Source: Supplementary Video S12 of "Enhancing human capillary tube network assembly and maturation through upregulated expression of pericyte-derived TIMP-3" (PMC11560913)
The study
The authors culture human endothelial cells (ECs, from umbilical vein), alone or with human brain pericytes carrying a doxycycline-inducible TIMP-3 (metalloproteinase inhibitor) transgene, in 3D collagen, and test how raising pericyte TIMP-3 affects capillary network assembly.

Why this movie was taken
It is a control from the early part of culture. Only ECs are present, with no pericytes and no TIMP-3 transgene, in 2.5 mg/mL type I collagen with serum-free medium containing defined growth factors (FGF-2, SCF, IL-3, SDF-1α, insulin supplement) plus doxycycline (1 µg/mL stated for inductions). Single panel, transmitted light, 10x objective, no fluorescent marker. One image every 15 min, 0-56 h of culture, played at 10.2 frames per second; no clock is printed ("No timestamp data"). Scale bar 100 µm. The companion movie is the same culture without doxycycline.

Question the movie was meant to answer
How do ECs alone behave and organise in the collagen over this period when doxycycline is present, and does the drug itself alter this?

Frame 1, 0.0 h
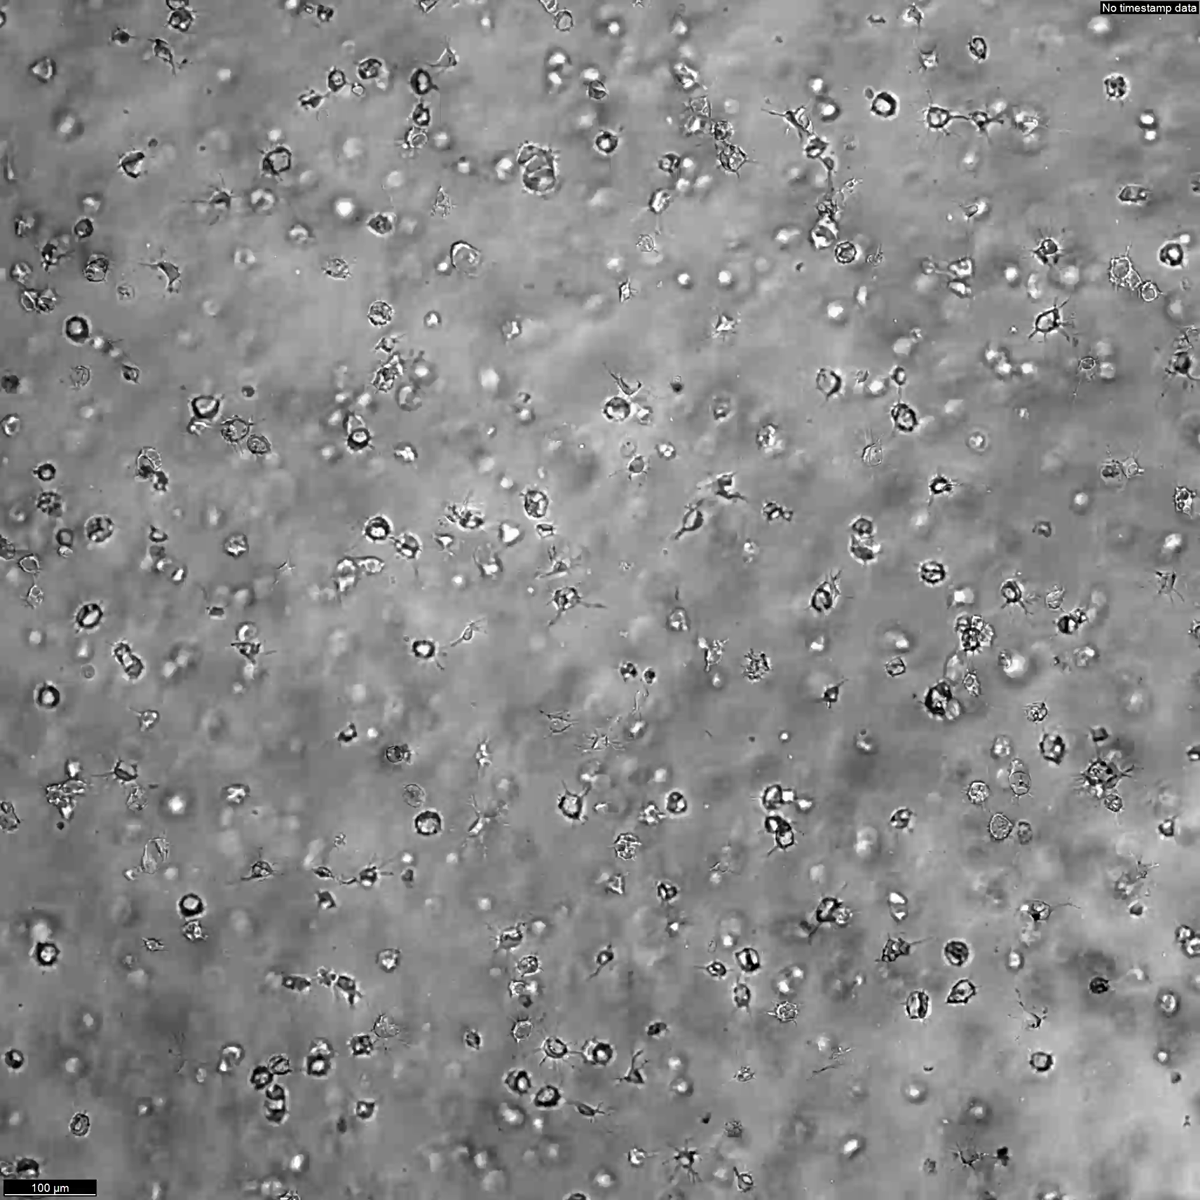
Human umbilical vein endothelial cells are embedded as single cells throughout a collagen I gel, with no pericytes to support or restrain them. In this kind of culture, ECs are known to grip collagen mainly through α2β1 integrin, extend processes using Cdc42- and Rac-driven actin, and clear paths and lumen spaces with the membrane-anchored protease MT1-MMP. FGF-2, SCF, IL-3, SDF-1α and insulin sustain survival and morphogenesis, so isolated cells can join into cords and hollow tubes. TIMP-3 would block that proteolysis. Since doxycycline induces the transgene but tetracyclines can themselves inhibit metalloproteinases, this EC-only control asks whether the drug alone slows assembly.

At this point the ECs are dispersed and have not built a network. Most are still rounded, and blurred cells above and below the focal plane show that they occupy the gel's depth. Many have already engaged the matrix: they bear short, spiky protrusions, and a few have stretched or sent out longer, branched processes, so the gel has probably had some time to set and the cells to attach. Some sit in pairs or short chains, which may reflect chance seeding as much as active joining. Pale centres in some cells could be early vacuoles, but refraction by round cells looks similar.

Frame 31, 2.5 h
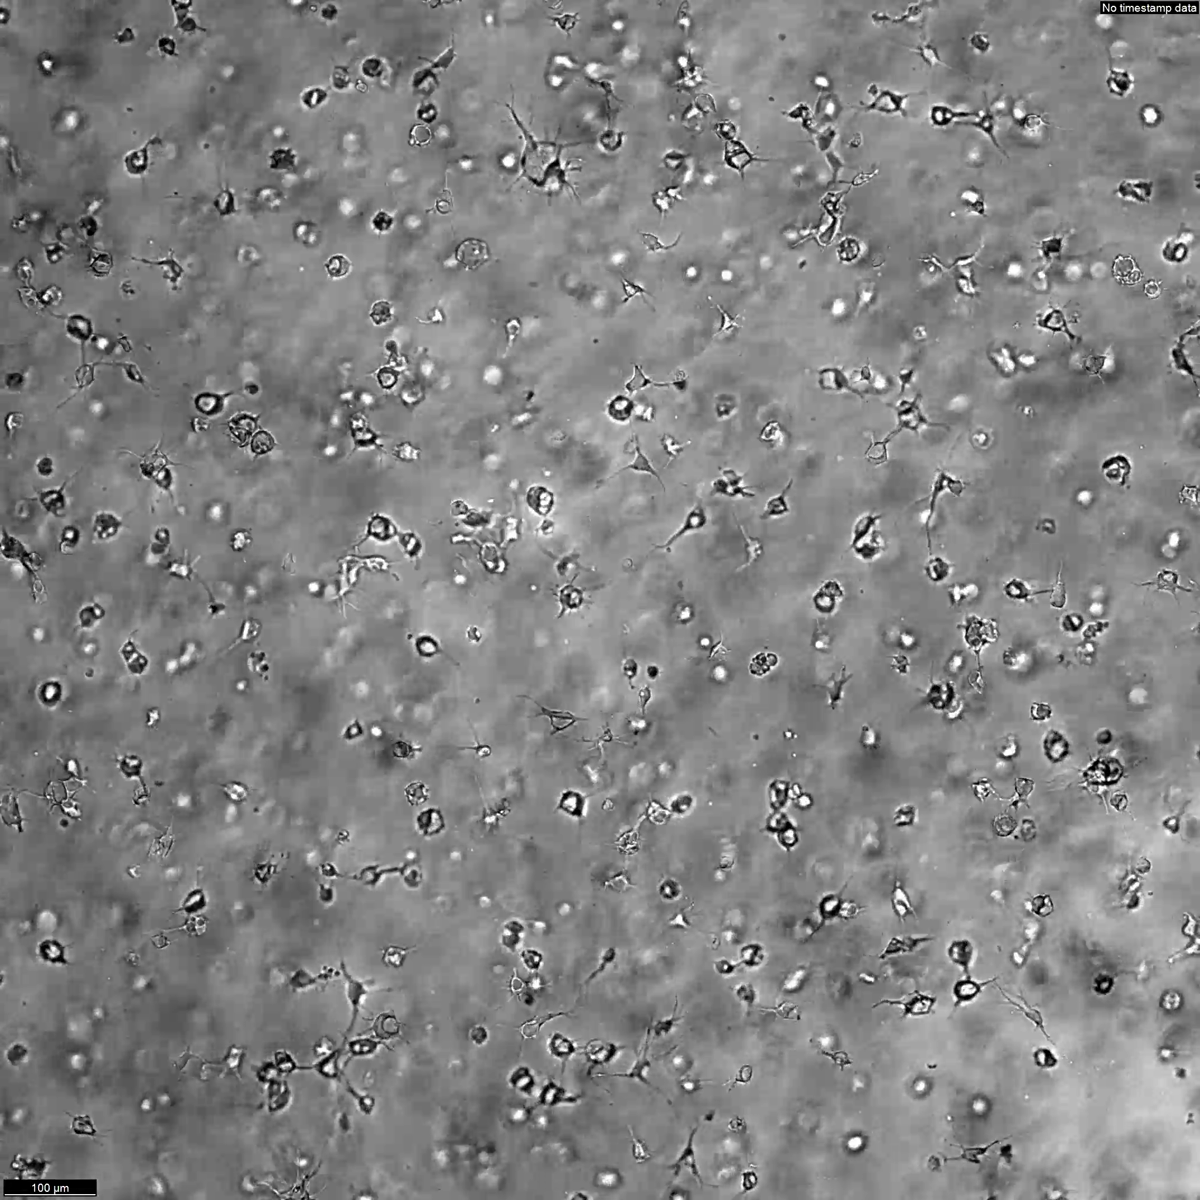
The ECs are switching from settling in to actively exploring the gel: many have replaced short spikes with long, tapering and often branched processes, while their bodies have mostly shifted little. Near the top, a large rounded cell or tight pair opened into a multipolar form, with its longest process reaching several tens of micrometres. Toward the lower right, a slender cell stretched within about the first 1.5 h until it spanned the gap between two rounded neighbours, and one of those joined another cell by a short stalk. In the lower left, a loose group became a branched chain.

This is the first step of assembly, probably actin-driven protrusion pulling against collagen through integrins. Contacts may arise by chance or by following tension-aligned fibres; overlap in depth could mimic some. Many cells remain round, so entry into morphogenesis is uneven. Doxycycline has not prevented early sprouting, but this movie alone cannot show whether it slows it. No definite lumens are visible.

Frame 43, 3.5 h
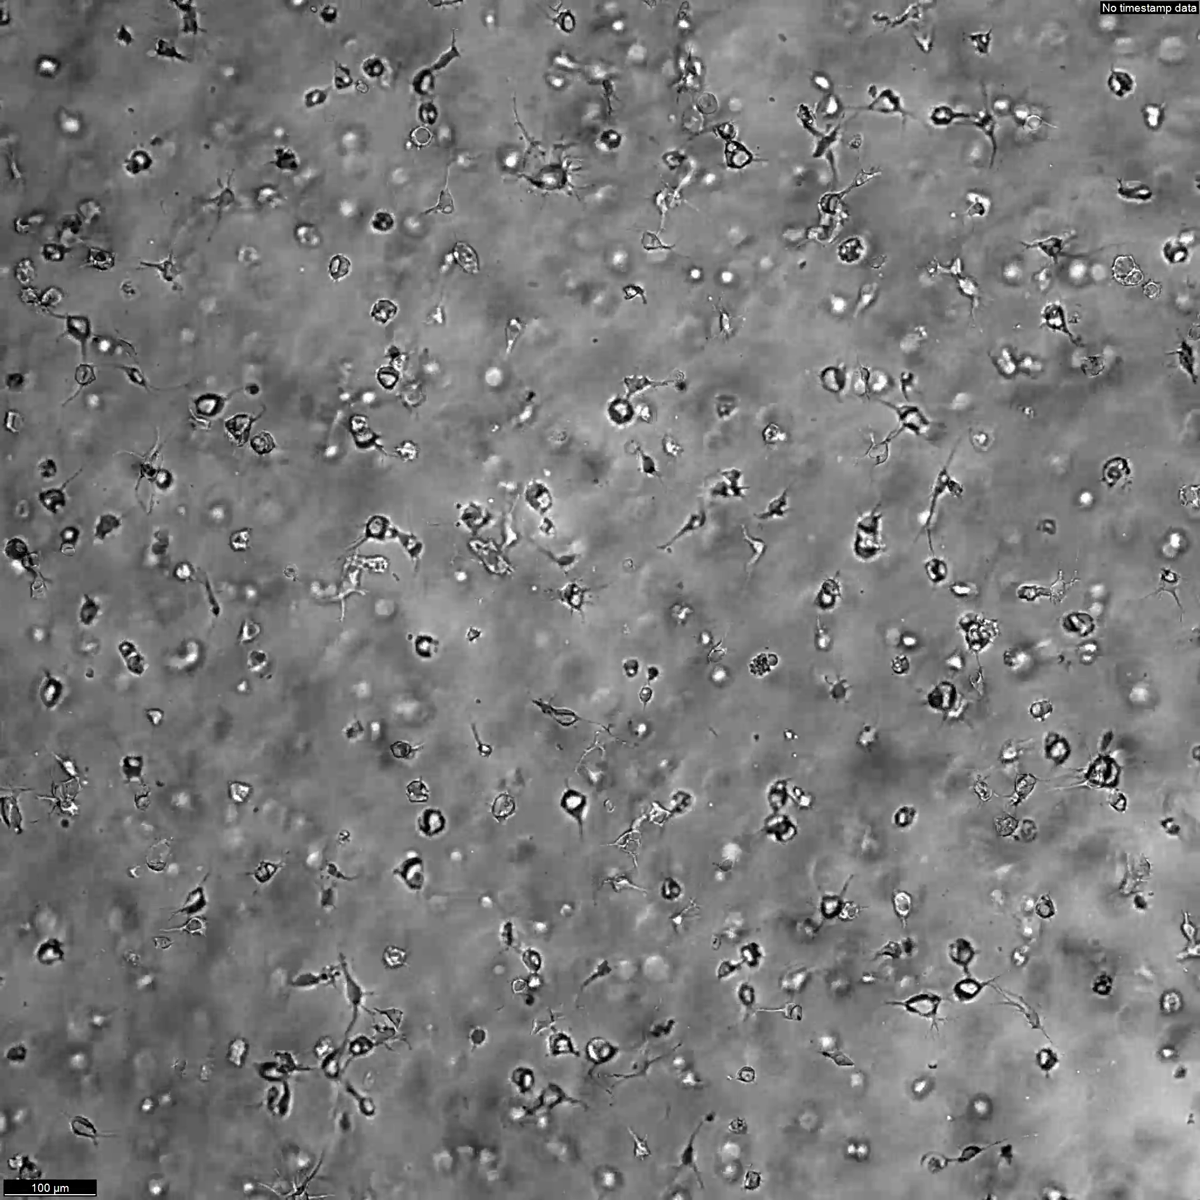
The ECs are testing the gel with protrusions that can be withdrawn as readily as extended, so assembly is a search rather than steady growth. Near the top, the broad multipolar cell has drawn its body into a compact form while keeping its long process. Several small spread cells in the centre have also rounded up, while others have grown new tapering processes. Contacts are just as selective: toward the lower left, a short three-cell chain lost its bridge as the middle cell drew in against one neighbour, whereas the slender cell spanning two neighbours toward the lower right and the branched chain both held.

Probably, Rac- and Cdc42-driven extension alternates with actomyosin contraction, and only well-anchored processes or adhesive contacts survive the pull. Shifts in depth could explain some shortening. Near the upper right, processes from neighbouring cells now appear to meet, but no continuous network or definite lumen has formed.

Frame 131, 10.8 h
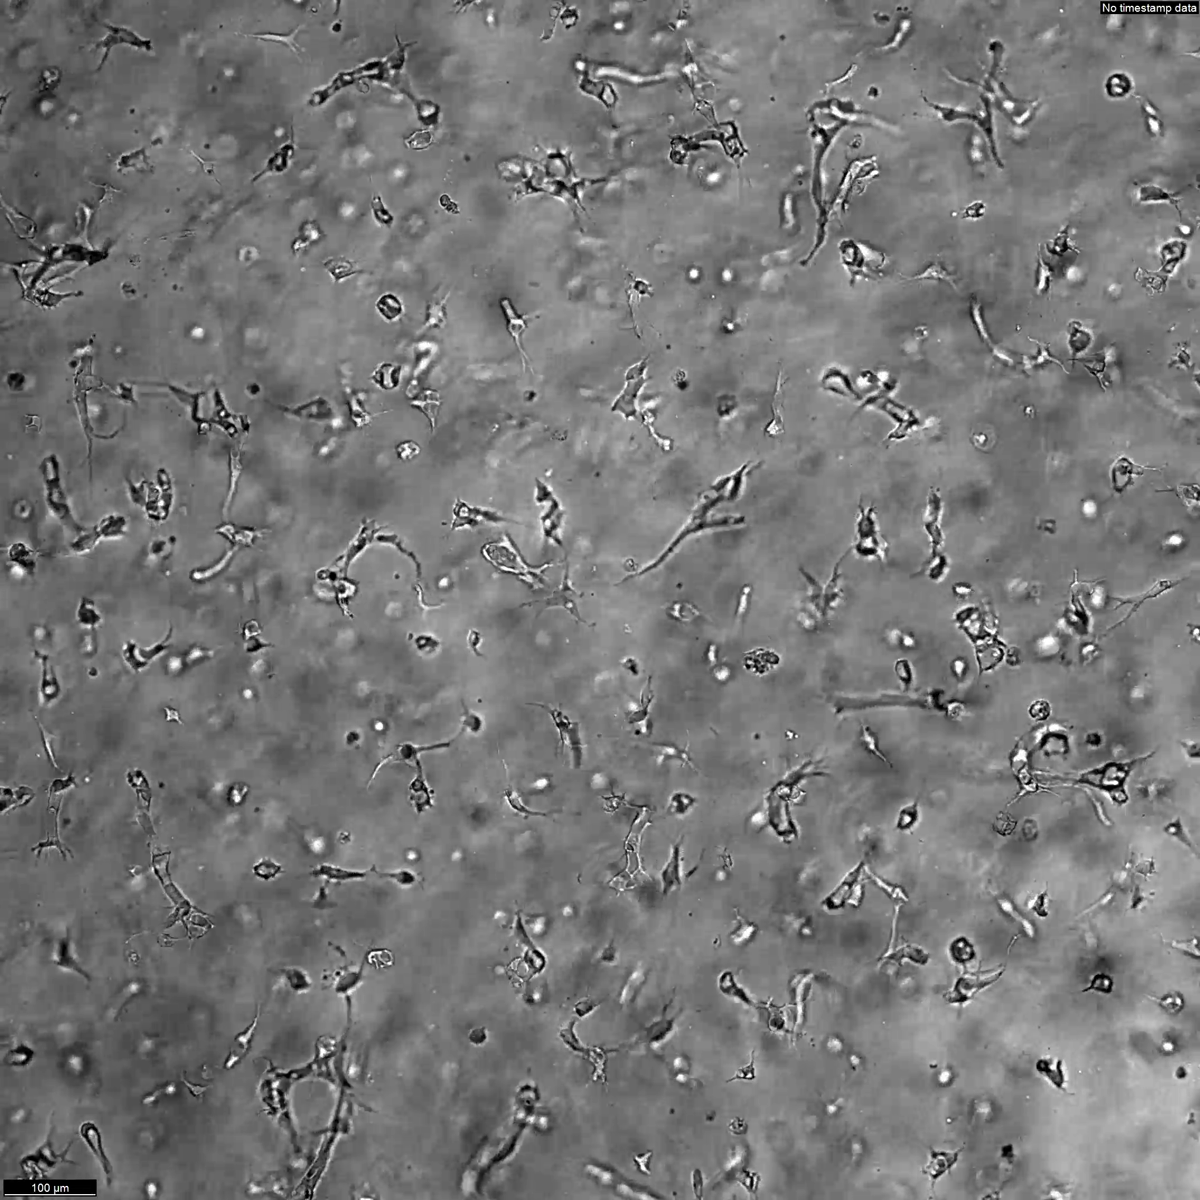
The ECs have moved from individual searching into collective assembly: many single cells and pairs are now elongated, multicellular cords, leaving fewer rounded cells. Near the right edge, a branching cell joined its neighbour by about 7 h and formed a smooth, curved cord. To its left, another group sent out a broad, parallel-sided extension that passed 100 µm within about 4 h, with its spread end leading. In the lower left, the branched chain closed around an oval gap that has persisted since about 7 h, more likely collagen enclosed by cords than a lumen.

Probably, cell-cell junctions now stabilise contacts while MT1-MMP opens paths that neighbours can reuse. Some smooth-sided segments with pale interiors may be early lumens, but transmitted light cannot confirm it. Remodelling continues: the slender bridge toward the lower right broke between about 7 and 8.4 h, and an oval outline near the top disappeared after 9.5 h. Doxycycline permits cord assembly, though any slowing needs the untreated comparison.

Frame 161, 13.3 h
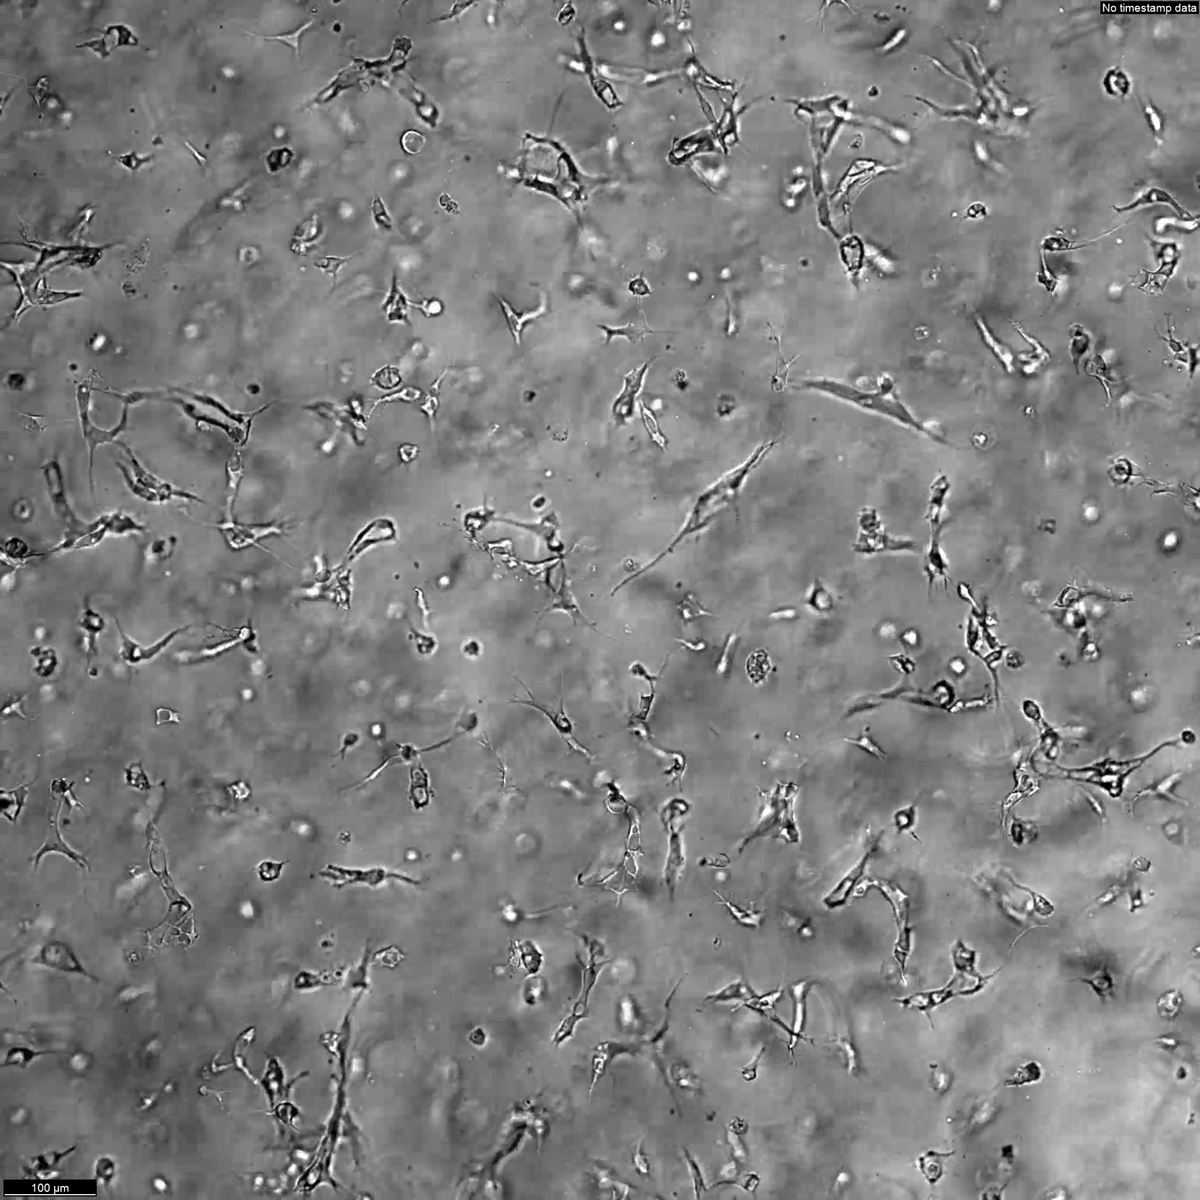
The ECs are now rearranging their cords as much as adding to them: contacts are remade while groups straighten and thicken. In the lower left, the left arm let go of the main cord between about 11.6 and 12.4 h, opening the oval gap. This supports collagen enclosed by separate cords rather than a lumen. Elsewhere, a forked group near the centre drew into a spindle, and a lumpy cluster to its upper right stretched into one well over 100 µm long, probably as cells align along tension-bearing collagen.

Toward the lower right, a cell body moved onto a thin stalk and turned it into a thicker cord, so a protrusion can become a track for the cell behind it. Nearby, the broad extension narrowed as its rear grew a new process toward the group above, apparently meeting it by 12.8 h. New loops near the top and centre enclose clear spaces, but these could also be gel between cells. The cords remain local, without a continuous network.

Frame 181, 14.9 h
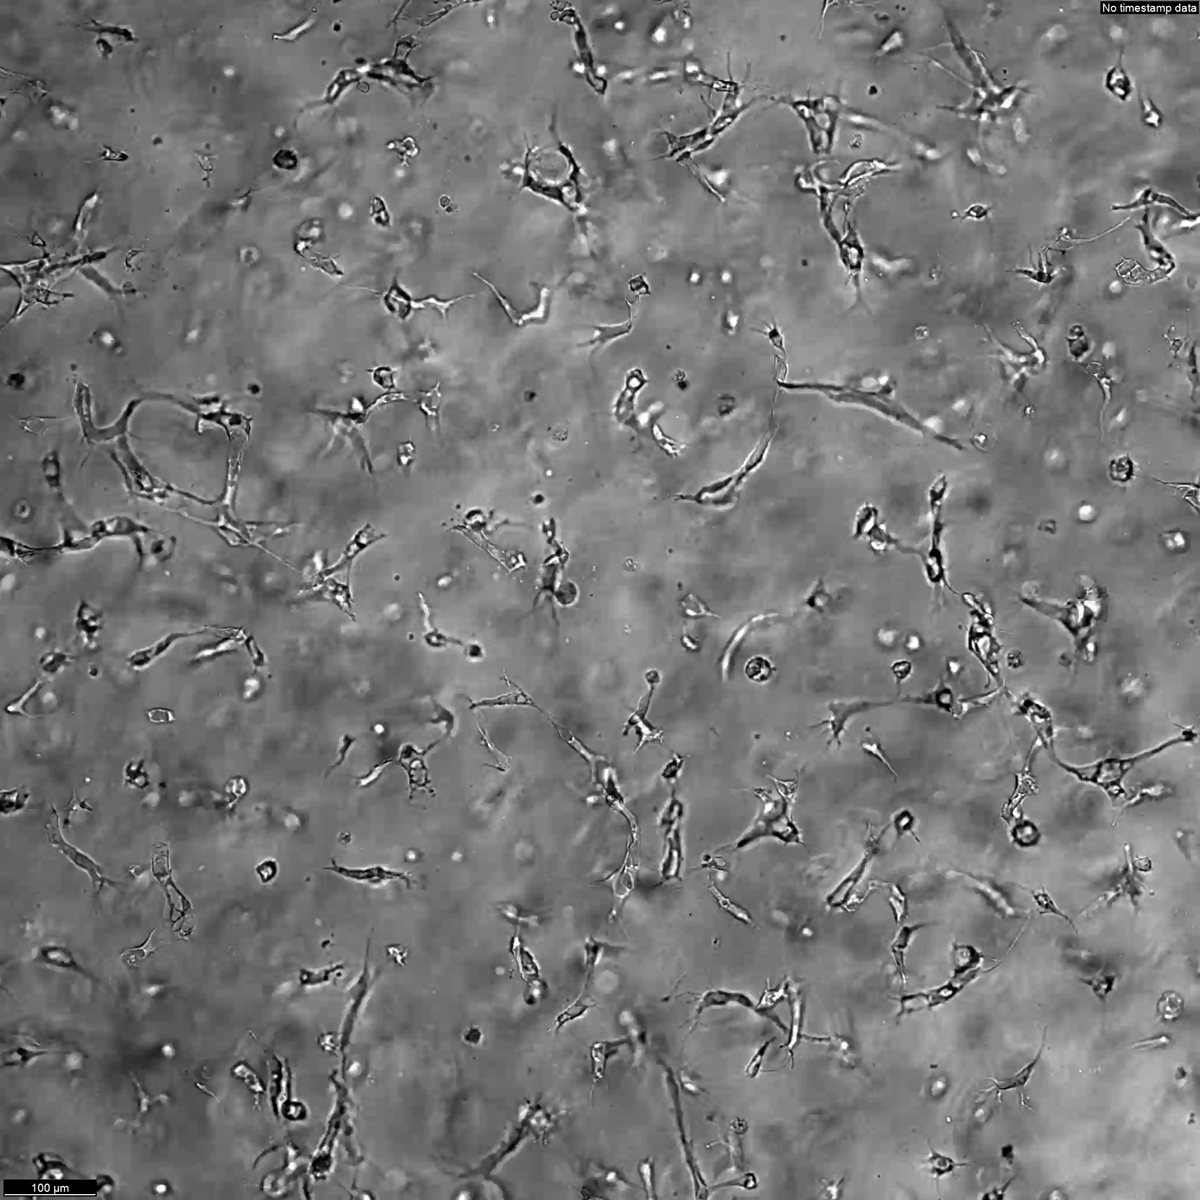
The ECs are now linking separate cords into larger units, while dropping connections that do not hold. On the left, the arm, upper cord, right-hand stem and a formerly separate cell below now close a ring around a gap roughly 100 µm across. That is far too wide for an early lumen, so it is probably a mesh of the future network around collagen. By contrast, the loop near the centre came apart by about 14 h, so it too was probably gel between cells; the smaller ring near the top persists and remains ambiguous.

Towards the lower right, the cord groups meet at a shared branch point by the end of the interval. Below the centre, a branched cell joined a neighbour by about 14 h while keeping a long trailing process, forming a chain exceeding 200 µm. Above them, the spindle shortened its long lower process from 13.8 h and had lost it by about 14.1 h, yet its other end apparently meets a neighbouring spindle. Selective retention of anchored, junction-bearing contacts probably drives this. Doxycycline still permits fusion.

